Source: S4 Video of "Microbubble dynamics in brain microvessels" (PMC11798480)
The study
The authors perfuse juvenile Wistar rats (postnatal day 5-15), shortly after death, with SonoVue microbubbles and a dye (Evans Blue or blue India ink; which one is not stated for this movie). They cut live cortical slices 250 µm thick, expose them to focused ultrasound like that used to open the blood-brain barrier, and film single bubbles with high-speed microscopy.

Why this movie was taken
It belongs to the millisecond-scale recordings, which cover a whole pulse. A microbubble in a microvessel receives one 10-ms pulse at 1 MHz; the caption gives 0.6 MPa peak-negative pressure, but the text points to a figure panel labelled 0.4 MPa. Ultrasound travels from left to right. Single greyscale transmitted-light view, 40x water-dipping lens, no fluorescent marker, motion-corrected. Filmed at 5,581 frames per second (about 0.18 ms apart). The printed clock runs from -3.3 to 23.4 ms; zero is presumably pulse onset. The white scale bar's length is not stated (about 10 µm if the camera's 0.16 µm pixel pitch applies).

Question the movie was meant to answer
How does a microbubble confined in a brain microvessel behave before, during and after an ultrasound pulse?

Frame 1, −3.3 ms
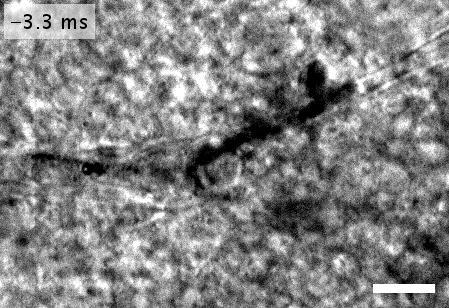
This is a cortical capillary in a live slice from a young rat, holding a gas microbubble just before ultrasound arrives. In life, endothelial cells joined by tight junctions line such a vessel, with basement membrane, pericytes and astrocyte endfeet around them. This wall is the blood-brain barrier, and it keeps most solutes out of the surrounding neuropil. Here there is no blood flow, and perfused dye marks parts of the lumen: a dark column fills the oblique segment and a short side branch, then ends where two parallel walls continue around a clear lumen, so filling is patchy.

The bubble, a lipid-shelled gas core, is probably the compact dark body with a bright centre in the thinner segment upstream along the ultrasound path. The dark material touching it could be dye or a second bubble. If the bar is 10 µm, the bubble is about 2 µm across, close to the lumen width, so the wall should restrict it. A rounded outline beside the bend is probably a cell body.

At −3.3 ms the system is at rest. The pulse will drive the gas to expand and contract about 10,000 times, testing whether the bubble moves, fragments or deforms the wall. The single oscillations are too fast for this camera, which will record their cumulative effects.

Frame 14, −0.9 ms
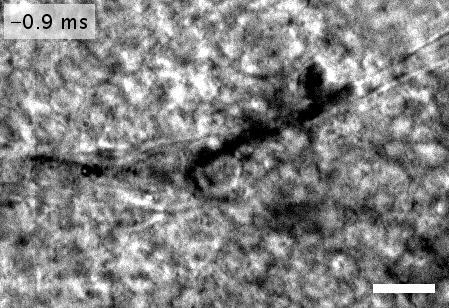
The vessel and its bubble are still at rest, which provides the baseline for the pulse. The bubble keeps its size and bright centre, and the dark material still touches it. The dye column, its side branch and the rounded outline at the bend also keep their shapes. A slight shift is shared by bubble, vessel and surrounding neuropil, so it is slice or stage movement rather than travel along the lumen.

This fits a vessel without perfusion. In living brain, capillary plasma and red cells typically move at around 1 mm/s, which would carry a free bubble roughly 2 µm, about its own width, in 2.4 ms. The stillness doesn't show that the bubble is wedged against the endothelium, because a loose one would also barely diffuse in that time. Nor does the gas core visibly dissolve, so rapid movement or size change after onset would probably be driven by the ultrasound.

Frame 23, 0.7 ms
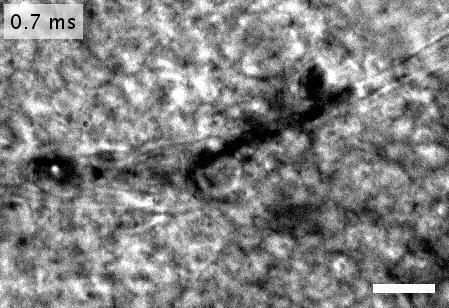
The pulse has begun, and the bubble is no longer at rest beside the dark plug. By 0.0 ms its compact body has gone, leaving a faint shadow slightly upstream that probably blurs its motion. From 0.2 ms a much larger dark body with a bright centre sits about 4 to 5 µm upstream (if the bar is 10 µm) and stays there. It is probably the same bubble, although fusion with an unseen one is possible.

This move is toward the ultrasound source, so primary radiation force along the beam doesn't explain it. Attraction to another bubble, or the geometry of the confining wall, might. The body looks several times wider and soft-edged, which fits large oscillations averaged over each exposure, though defocus could exaggerate it. Real expansion has support from the tissue: the neuropil on the two sides of the vessel moves apart by about 0.15 to 0.2 µm from 0.2 ms, only beside the bubble, so the oscillating gas is probably loading the wall.

The plug stays behind without expanding, so dye is now likelier than a second bubble. The dye column keeps its shape with no clear leak, but the whole field has also begun to shift along the beam, by about 0.2 µm.

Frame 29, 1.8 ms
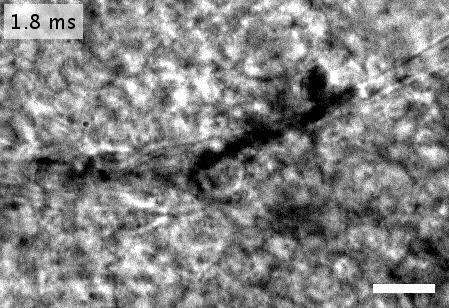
The bubble's large oscillating body collapses to a remnant in under half a millisecond, while the ultrasound is still on. It holds its place and bright centre to 0.9 ms, shrinks to a hooked remnant at 1.1 ms, and is gone by 1.3 ms. From 1.4 ms a smaller, angular dark body with a bright notch settles just upstream of the plug, about 4 µm along the vessel (if the bar is 10 µm).

Probably the gas core lost volume, by fragmenting or shedding lipid and gas, and what remains was carried back along the lumen. This time radiation force could explain the direction, though microstreaming or attraction to nearby gas could too. A bubble leaving the focal plane could also look smaller. The neuropil beside the vessel stays pushed apart by about 0.2 µm, so the local load has not fallen with the apparent size, and gas is probably still oscillating.

A dark strip stays behind along the wall. It already formed part of the earlier body, so I probably overstated the bubble's expansion. The plug and dye column show no leak. The whole tissue keeps moving along the beam, now about 0.5 µm from rest, probably because ultrasound pushes the slice as a whole.

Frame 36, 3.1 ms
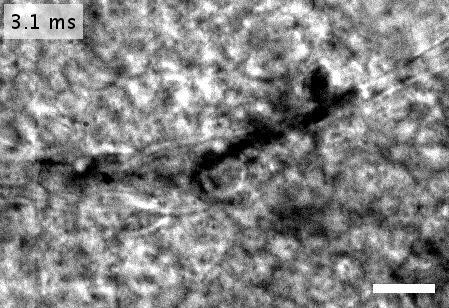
The violent phase has given way to a standstill, although about 1,300 more acoustic cycles have passed. The angular remnant stays just upstream of the plug from 1.8 to 3.1 ms, neither travelling nor clearly shrinking. If it still holds gas, something must oppose the radiation force along the beam. The likeliest candidates are contact with the endothelium or the plug, or adhesion of collapsed shell lipid.

The bright notch strengthens and fades, and is clearest at 3.1 ms. That could be gas still oscillating or shifting slightly, but a single brighter frame doesn't establish regrowth. The remnant could also be mostly dye or shell debris, with the active bubble out of focus. Either way cavitation has probably not stopped, because the neuropil on the two sides of this segment stays about 0.2 µm further apart than before the pulse (if the bar is 10 µm).

The whole field, vessel and neuropil together, meanwhile creeps about another 0.35 µm along the beam. Such a shared, steady motion fits sustained acoustic push on the slice better than a pull by this one bubble. No dye escape is visible, although subtler barrier opening would not show in this view.

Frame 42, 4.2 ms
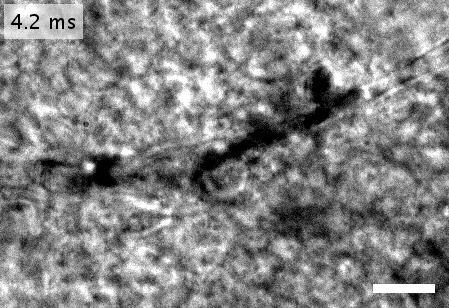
The bubble activity restarts while the pulse is still on, and it now reaches the plug. The angular remnant fades at 3.3 ms, and by 3.5 ms the dark material has gathered around the plug. From 3.6 to 4.0 ms a compact hooked body with a small bright notch spans much of the lumen there, about 4 µm along the beam (if the bar is 10 µm). At 4.2 ms it abruptly widens, with an intense bright spot on its upstream side.

So the standstill I described was only a pause. Probably gas was pushed downstream by radiation force and then oscillated more strongly, perhaps after fusing with other gas or taking up dissolved gas. The plug's involvement makes a second bubble plausible again, though the active bubble may simply overlap dye.

The stronger oscillation loads the vessel's surroundings: the neuropil on its two sides, which had come slightly together at 3.5 ms, is about 0.3 µm further apart than at rest by 4.2 ms. The bright upper wall edge shortens beside the body, but refraction by gas could do that, and no dye escape is clear.

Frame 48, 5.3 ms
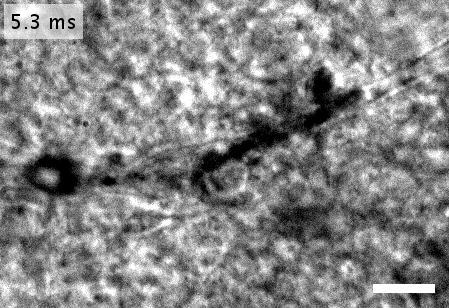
The bubble again travels toward the ultrasound source, the second such move during the pulse. It stays at the plug until 4.5 ms, its dark body rounding around the bright spot, then jumps about 5 µm upstream by 4.7 ms (if the bar is 10 µm). After another step by 5.1 ms, it becomes a thick ring roughly 6 to 8 µm across.

Radiation force along the beam cannot explain this direction. Attraction to unseen gas, confinement by the wall, or jetting during asymmetric collapse might. The ring probably averages many strong oscillations of enlarged or fused gas, although defocus may widen it.

Only two small dark spots remain near opposite sides of the lumen where the plug was, so I was wrong to treat it as inert: it was at least partly gas, or dye the bubble dispersed. The ring overlaps the dark wall strip and reaches slightly beyond it, and the neuropil on the two sides of the vessel is now 0.3 to 0.4 µm further apart than at rest. The oscillating gas is therefore probably stretching the endothelium, although the wall edge itself is not resolved. The downstream dye column holds.

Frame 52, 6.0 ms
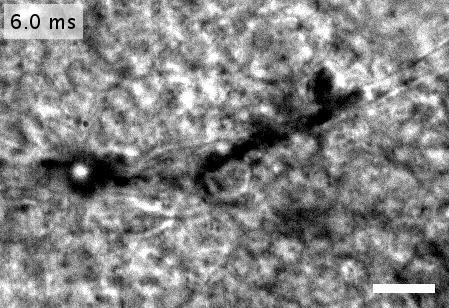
The bubble reverses again and runs downstream, with the ultrasound beam, back to the old plug site. Its bright centre travels about 5 to 6 µm between 5.3 and 5.8 ms (if the bar is 10 µm), or roughly 1 cm/s, then slips back slightly by 6.0 ms. Radiation force fits this direction, but the second round trip over the same stretch suggests that a competing pull, such as attraction to other gas or wall recoil, repeatedly gains the upper hand.

The ring first stretches along the lumen, then becomes a more compact body that merges with or overlaps the two spots left there. A faint oval outline lingers behind it at 5.6 and 5.8 ms and is largely lost by 6.0 ms. This could be stretched endothelium relaxing, or dye and shell material dispersing. The dark strip on the upper wall outlasts the bubble's passage, so it is probably adherent dye or debris. The downstream dye column remains intact, with no visible leak.

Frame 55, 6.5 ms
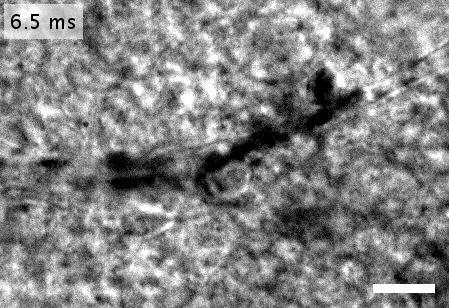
The bubble holds at the old plug site until 6.2 ms, then surges downstream with the beam and beyond that site for the first time. At 6.4 ms its bright centre is drawn out along the vessel behind a dark block spanning the lumen. By 6.5 ms the compact body is gone, and two parallel dark bands start where the two spots lay and run about 8 to 12 µm toward the bend (if the bar is 10 µm).

The bands flank a paler core about 3 µm apart, probably the sides of gas stretched into the lumen or blurred by several centimetres per second of travel. Dye swept along the endothelium, or fragments, could look similar. Radiation force fits the direction, perhaps helped by gas further downstream.

The bright upper wall edge disappears beside the bands, which may be refraction rather than damage. The upstream wall strip stays put, supporting adherent material. The dye column shows no displacement or leak.

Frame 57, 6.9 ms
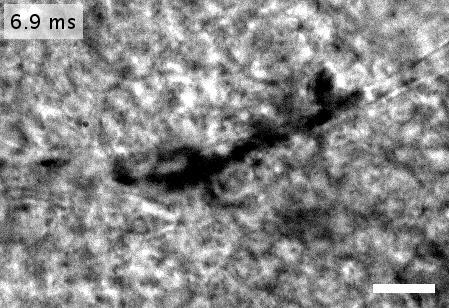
The bubble completes its downstream run and reaches the dye column at the bend, with about 3 ms of pulse left. By 6.7 ms the parallel bands have given way to a compact dark body about 6 to 7 µm wide (if the bar is 10 µm) around a bright core, so they were probably stretched or fast-moving gas. By 6.9 ms the core has advanced another 2 µm or so, roughly 1 cm/s, and the body has closed the gap to the column.

This passage brings the largest tissue load so far. The neuropil below the vessel is pushed outward by about 0.5 µm and that above it by about 0.2 µm, carrying the bright line in the lower neuropil with it, while the segment the bubble left relaxes. The stretch follows the bubble, so the gas is probably distending the endothelium and basement membrane around it, although the wall itself is not resolved.

The column's rounded upstream end merges with the bubble, and the rounded outline at the bend is shoved about 0.3 µm downstream. Probably the bubble pushes or mixes the dye, although overlap could look similar. Behind it, a pale oval remains between dark edges, perhaps dilated lumen, residual gas or dye-coated wall. No dye escape is visible.

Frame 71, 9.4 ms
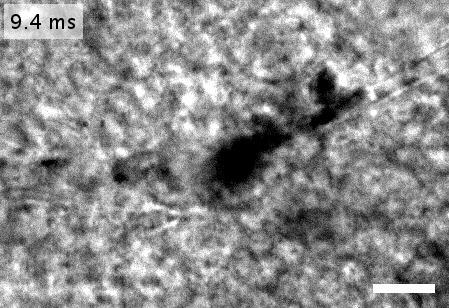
The bubble shuttles along the segment before the bend, then breaks into the bend with about 0.6 ms of pulse left. By 7.3 ms it has withdrawn from the dye column. Its bright centre then moves back and forth by roughly 2 to 6 µm (if the bar is 10 µm), until 9.3 ms. A competing pull, perhaps wall recoil or attraction to other gas, probably still opposes radiation force. The neuropil flanking this segment stays 0.4 to 0.9 µm further apart than at rest, and the rounded outline at the bend is shoved up to about 0.75 µm downstream. The column reappears behind the bubble, but the dye hooked around that outline is smeared.

Between 9.3 and 9.4 ms the bubble jumps about 7 to 8 µm downstream, at about 4 cm/s, and becomes a soft-edged dark body about 9 µm across with no bright centre. It merges with the column and hides much of the rounded outline, wider than the lumen there. This could be distended endothelium, gas or dye leaving the vessel, or a bubble out of focus, so a breach isn't established. The segment behind pales, and its neuropil springs back within the same frame, so the stretch there was elastic and depended on the bubble.

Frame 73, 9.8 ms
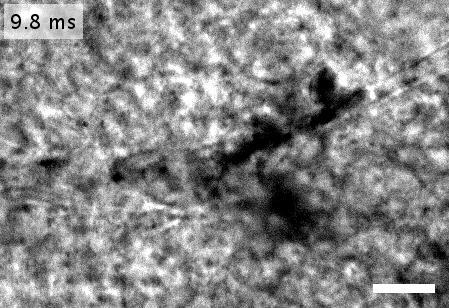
The bubble leaves the visible bend shortly before the pulse should end, and this is the strongest hint so far that it has crossed the vessel wall. The broad body persists at 9.6 ms with a softer upstream edge, but by 9.8 ms it has gone. A diffuse dark patch now lies about 9 to 10 µm away (if the bar is 10 µm), on the far side of the dye column's lower wall and outside its visible lumen. If this is the same gas, it moved at about 5 cm/s, partly along the beam and partly sideways.

Extravasation through a ruptured or stretched endothelium would fit, and in chick-membrane vessels driven at 1 MPa and above, bubbles do escape within milliseconds [PMC10945333]. Entry into a branch below the focal plane fits too, because the patch is blurred and reaches a broad shadow that was present before the pulse, which could be a deeper dye-filled vessel. A thin dark trace toward the column could mark either route.

The column reappears as a narrow strip, so the wide body at 9.4 ms was not lasting distension. No wall gap is resolved, and the patch could also contain dye.

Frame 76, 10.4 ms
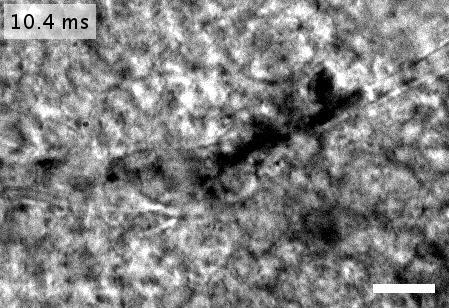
The pulse should now be over, and the mobile dark material comes to rest outside the visible lumen. Between 9.8 and 10.0 ms the patch jumps about 8 µm further from the dye column (if the bar is 10 µm), again along the beam and sideways. Then, from 10.0 to 10.4 ms, it keeps its place and darkness, smaller and fainter than at 9.8 ms, so the acoustic drive probably powered the motion.

The old shadow there has itself been rearranged. Its near side is now paler than before the pulse and its far side darker, in roughly equal amounts, with the darkest part about 5 µm further from the column. That looks more like existing material pushed along, perhaps dye in a deeper vessel, than a purely new deposit. In another recording from this study, a bubble that escaped into neuropil stays visible as a sharp ring with a bright centre, and none is seen here. Escape out of focus remains possible.

Small specks persist just outside the column's wall, perhaps gas fragments, dye or tissue detail. The column survives, but the dye hooked around the rounded outline is broken up and the outline sits about 0.7 µm downstream of its old place, so the bend has been deformed.

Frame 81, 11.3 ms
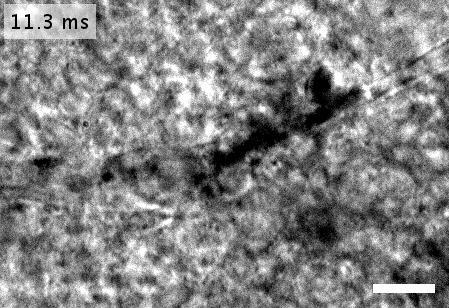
With the pulse over, gas transport has stopped and the tissue relaxes. The dark patch beyond the dye column stays at its resting place, still blurred, which supports the idea that ultrasound drove the earlier jumps. It could be surviving gas, displaced dye or a mixture, and its persistence does not settle whether it lies in neuropil or in a deeper branch.

The entire field, which had been carried almost 2 µm along the beam during the pulse (if the bar is 10 µm), now runs back toward the ultrasound source. The old plug site, the wall strip and the near end of the dye column return about 0.6 µm between 10.4 and 11.3 ms, and neuropil far above the vessel about 0.4 µm. Most of this is therefore the slice returning as a whole after the acoustic push ends, with a smaller extra recoil near the vessel where the bubble had been pushing. That extra part is probably elastic.

The remaining dark spots in the shuttled segment persist without reuniting into a bubble. No gross collapse of the vessel or spreading dye leak is visible.

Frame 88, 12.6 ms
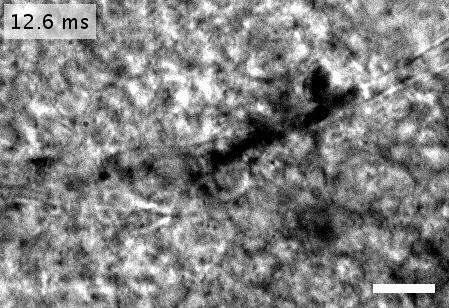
The vessel and all the neuropil in view are still settling after the pulse, with no new bubble activity. The spot at the old plug site, the wall strip and the near end of the dye column move about another 0.4 to 0.5 µm toward the ultrasound source (if the bar is 10 µm), while neuropil well above the vessel moves about 0.3 µm. So most of the return is shared by the whole field, which fits a slice that ultrasound pushed and now lets go. The extra 0.1 to 0.15 µm near the vessel probably reflects local viscoelastic strain left by the bubble: matrix and cell processes give it back gradually as fluid redistributes.

The blurred patch beyond the column neither travels nor spreads measurably within the tissue. Its persistence doesn't separate gas from dye, because even a shell-free micrometre-sized bubble can take milliseconds or longer to dissolve, and SonoVue's sulphur hexafluoride dissolves poorly.

The column keeps its side branch and the narrow pale break it had before the pulse, with no growing dye halo. That argues against a gross, pressure-driven leak, but diffusion through a small barrier opening would be too slow to show here.

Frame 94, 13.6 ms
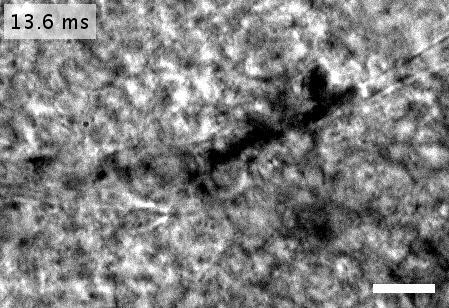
The vessel and neuropil are still easing back, more slowly, and the gas shows no renewed activity. Features near the vessel return about another 0.35 µm toward the ultrasound source (if the bar is 10 µm) and distant neuropil about 0.25 µm. The movement is smooth from frame to frame, so it is a real return rather than jitter. Its slowing fits viscoelastic relaxation, although most of it belongs to the slice as a whole.

The blurred patch beyond the dye column keeps its place in the tissue and its rough extent more than 3 ms after the pulse should have ended. A freely rising bubble this small would move only nanometres in that time, so its stillness doesn't show that tissue traps it, or that it is gas at all.

The column keeps its side branch and pale break, and the shuttled segment doesn't refill. This is expected without perfusion pressure, and it means that even a torn wall would have little flow to push dye out.

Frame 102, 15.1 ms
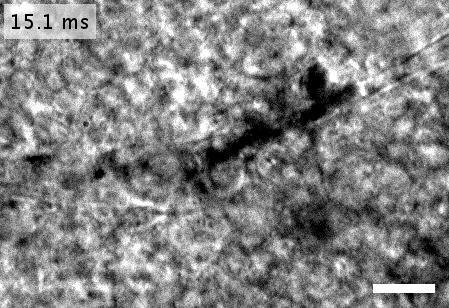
The vessel and neuropil are nearing rest, about 5 ms after the pulse should have ended. Features near the vessel move another 0.3 to 0.35 µm toward the ultrasound source (if the bar is 10 µm), and distant neuropil slightly less. By now roughly five-sixths of the displacement along the beam has been given back, so the carried tissue behaves largely elastically. The rounded outline at the bend is an exception: relative to its surroundings it still sits about 0.4 µm downstream, a deformation that outlasts the load.

The blurred patch beyond the column persists without travelling through the tissue or clearly shrinking, and the shuttled segment doesn't refill. The pulse therefore left a lasting rearrangement of gas or dye, although the patch's location inside or outside a vessel is still unresolved.

The column keeps its side branch and pale break. Dye bound to albumin would probably diffuse only a few tenths of a micrometre through neuropil in 5 ms, and ink particles less. Slower responses, such as endothelial calcium signalling or pericyte contraction, usually take far longer than this, so the quiet doesn't show that the barrier or its cells are unharmed.

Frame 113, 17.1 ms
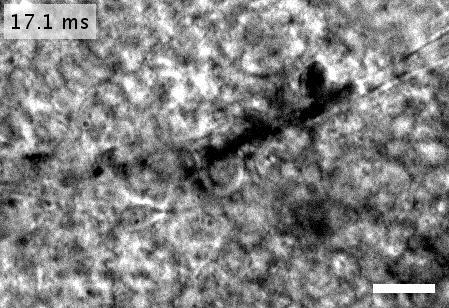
The vessel and neuropil remain close to rest about 7 ms after the pulse should have ended, with no renewed bubble activity. The wall strip, the spot at the old plug site and the dye column move together by about 0.3 to 0.5 µm (if the bar is 10 µm), more across the beam than toward its source. A shared shift in that direction fits residual slice drift, like the drift already present before the pulse, while the return along the beam has almost run out.

The dye column's pale break is unchanged and was there before the pulse, so it marks patchy filling rather than a gap opened by the bubble. Dye is not flowing back either, which is expected since nothing perfuses the vessel.

The blurred patch beyond the column persists without clear movement or shrinkage. Whatever the pulse rearranged there is stable on this timescale, but its stability doesn't distinguish gas from dye, or neuropil from a deeper branch.

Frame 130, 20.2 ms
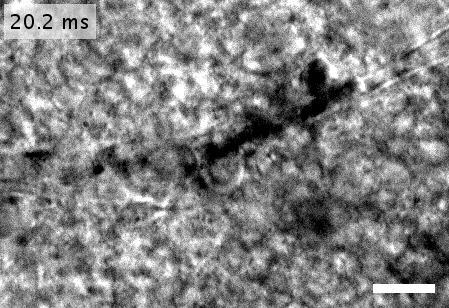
The vessel and neuropil stay at rest about 10 ms after the pulse should have ended, so the quiet period now roughly equals the pulse itself, with no sign of renewed bubble activity. The wall strip, the spot at the old plug site and the blurred patch beyond the dye column shift together by about 0.3 to 0.4 µm (if the bar is 10 µm), mainly across the beam. Recoil along the beam would not produce this, so slice movement or slight focus drift is likelier.

The column's pale break stays as it was before the pulse, with no sign of dye moving in or out.

The patch neither spreads nor clearly shrinks, and the shuttled segment stays largely empty of the dark material it held during the pulse. Without perfusion or acoustic drive, little remains to move gas or dye over milliseconds. This persistence shows a lasting displacement, but not whether the endothelium was breached.

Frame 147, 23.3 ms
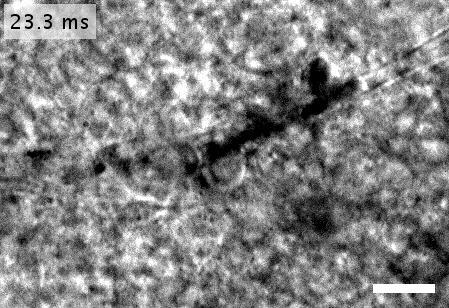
The vessel and neuropil remain at rest to the end of the recording, about 13 ms after the pulse should have ended. The wall strip, the spot at the old plug site, the dye column and the blurred patch shift together by roughly 0.2 to 0.4 µm (if the bar is 10 µm), now slightly away from the ultrasound source. Recoil would not reverse like this, so the small late shifts are better explained by slice movement, although the larger return just after the pulse followed the end of the acoustic push.

The patch beyond the column persists, and the column keeps its branch without a growing halo. The rounded outline at the bend still lies about 0.35 µm downstream of its old place, and the dye around it stays broken up. The microbubble therefore rested before the pulse, then shuttled, changed apparent size and pushed the neuropil outward during it. Afterwards it left a deformed bend and a shadow whose darkness has moved away from the column. Extravasation is plausible, but without a resolved wall gap or a permeability tracer, this movie cannot show that the endothelium was breached.

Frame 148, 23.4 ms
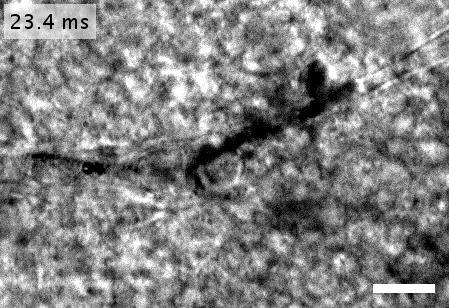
The vessel probably did not do this: the final frame shows the pre-pulse state rather than a response. Within one frame, the compact body with its bright centre is back touching the plug, the thin dark line links it to the wall strip, and dye again hooks around the rounded outline at the bend. Without perfusion or acoustic drive, gas and scattered dye would not reassemble together in about 0.18 ms. The frame matches the one at −3.3 ms as closely as neighbouring frames match each other, and its small remaining offset continues the pre-pulse slice drift backward. A camera-buffer wrap that placed the frame from just before −3.3 ms at the end is therefore the likeliest cause.

If so, 23.3 ms is the true end state, and the pair compares after with before. The pulse lost or displaced the bubble, broke the dark line into spots, and disrupted the dye at the bend. The broad faint shadow already lay beyond the column, and it has lost darkness on its near side while gaining about as much on its far side. It was therefore mainly moved rather than newly made, perhaps dye in a deeper vessel. Endothelial breach remains unproven.

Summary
A cortical capillary's endothelium normally confines blood and maintains the blood-brain barrier. This unperfused vessel holds a probable microbubble and patchy dye, both at rest from −3.3 ms until onset. Once driven, the gas appeared larger upstream (0.2–0.9 ms), shrank to a remnant, paused (1.8–3.1 ms) and reactivated (3.6–4.2 ms). It then shuttled along the lumen, moving toward the ultrasound source by 4.7–5.1 ms and downstream by 5.8 ms. Radiation force fits the downstream runs, while the upstream moves need another force. Wherever the bubble worked, neuropil on the two sides of the vessel moved apart, by 0.2 to 0.4 µm upstream and 0.4 to 0.9 µm near the bend (6.7–9.3 ms, if the bar is 10 µm).

It reached the dye column at 6.9 ms, withdrew, then broke into the bend by 9.4 ms as a broad dark body. By 9.8–10.0 ms a blurred patch lay outside the visible lumen, where a pre-existing shadow had shifted its darkness away from the column. The whole field, carried almost 2 µm along the beam, returned toward the source until about 17 ms, slightly further near the vessel. The 23.4 ms frame repeats the pre-pulse scene, so I treat 23.3 ms as the end.

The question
The movie answers the question partly. Before the pulse, the bubble rests (−3.3 to −0.9 ms). During it, the gas changes apparent size, pauses, reverses direction, travels far along the vessel and deforms the surrounding tissue (0.2–10.0 ms), so confinement does not hold it in place. Afterwards, transport stops, leaving displaced gas or dye and a bend that is still deformed (10.0–23.3 ms).

The frames at 9.4, 9.8 and 10.0 ms suggest extravasation, but no wall gap is resolved, and the shifted shadow keeps a deeper, dye-filled branch as a strong alternative. Individual 1-MHz oscillations are not resolved, and size is confounded by motion blur and focus. Bubble identity, fusion, fragmentation and barrier opening therefore remain uncertain.

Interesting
1. The gas repeatedly moves against the beam (by 0.2 and 4.7 ms). Attraction to hidden gas, or wall confinement, could oppose radiation force. I am fairly sure of the motion, but not its cause. Reversing the beam and imaging several focal planes would help.

2. Two tissue motions can be separated. The whole field, including the distant side branch, lies about 1.9 µm further along the beam at 9.4 ms than before onset and gives most of that back by 15.1 ms. Three other recordings from this study shift the same way, so this is probably ultrasound pushing the slice. On top of it, the neuropil's outward stretch follows the bubble and vanishes within one frame of its leaving at 9.4 ms, so the gas probably causes it. I am fairly sure of both motions. Recordings without bubbles would test the first cause.

3. The rounded outline at the bend still sits about 0.35 µm downstream at 23.3 ms, and the dye hooked around it is broken up after the gas passed. Local wall or cell injury is possible, but plastic tissue deformation and washing dye aside are at least as likely, so confidence in injury is low. Labelled endothelium and pericytes, a permeability tracer and later electron microscopy would test it.

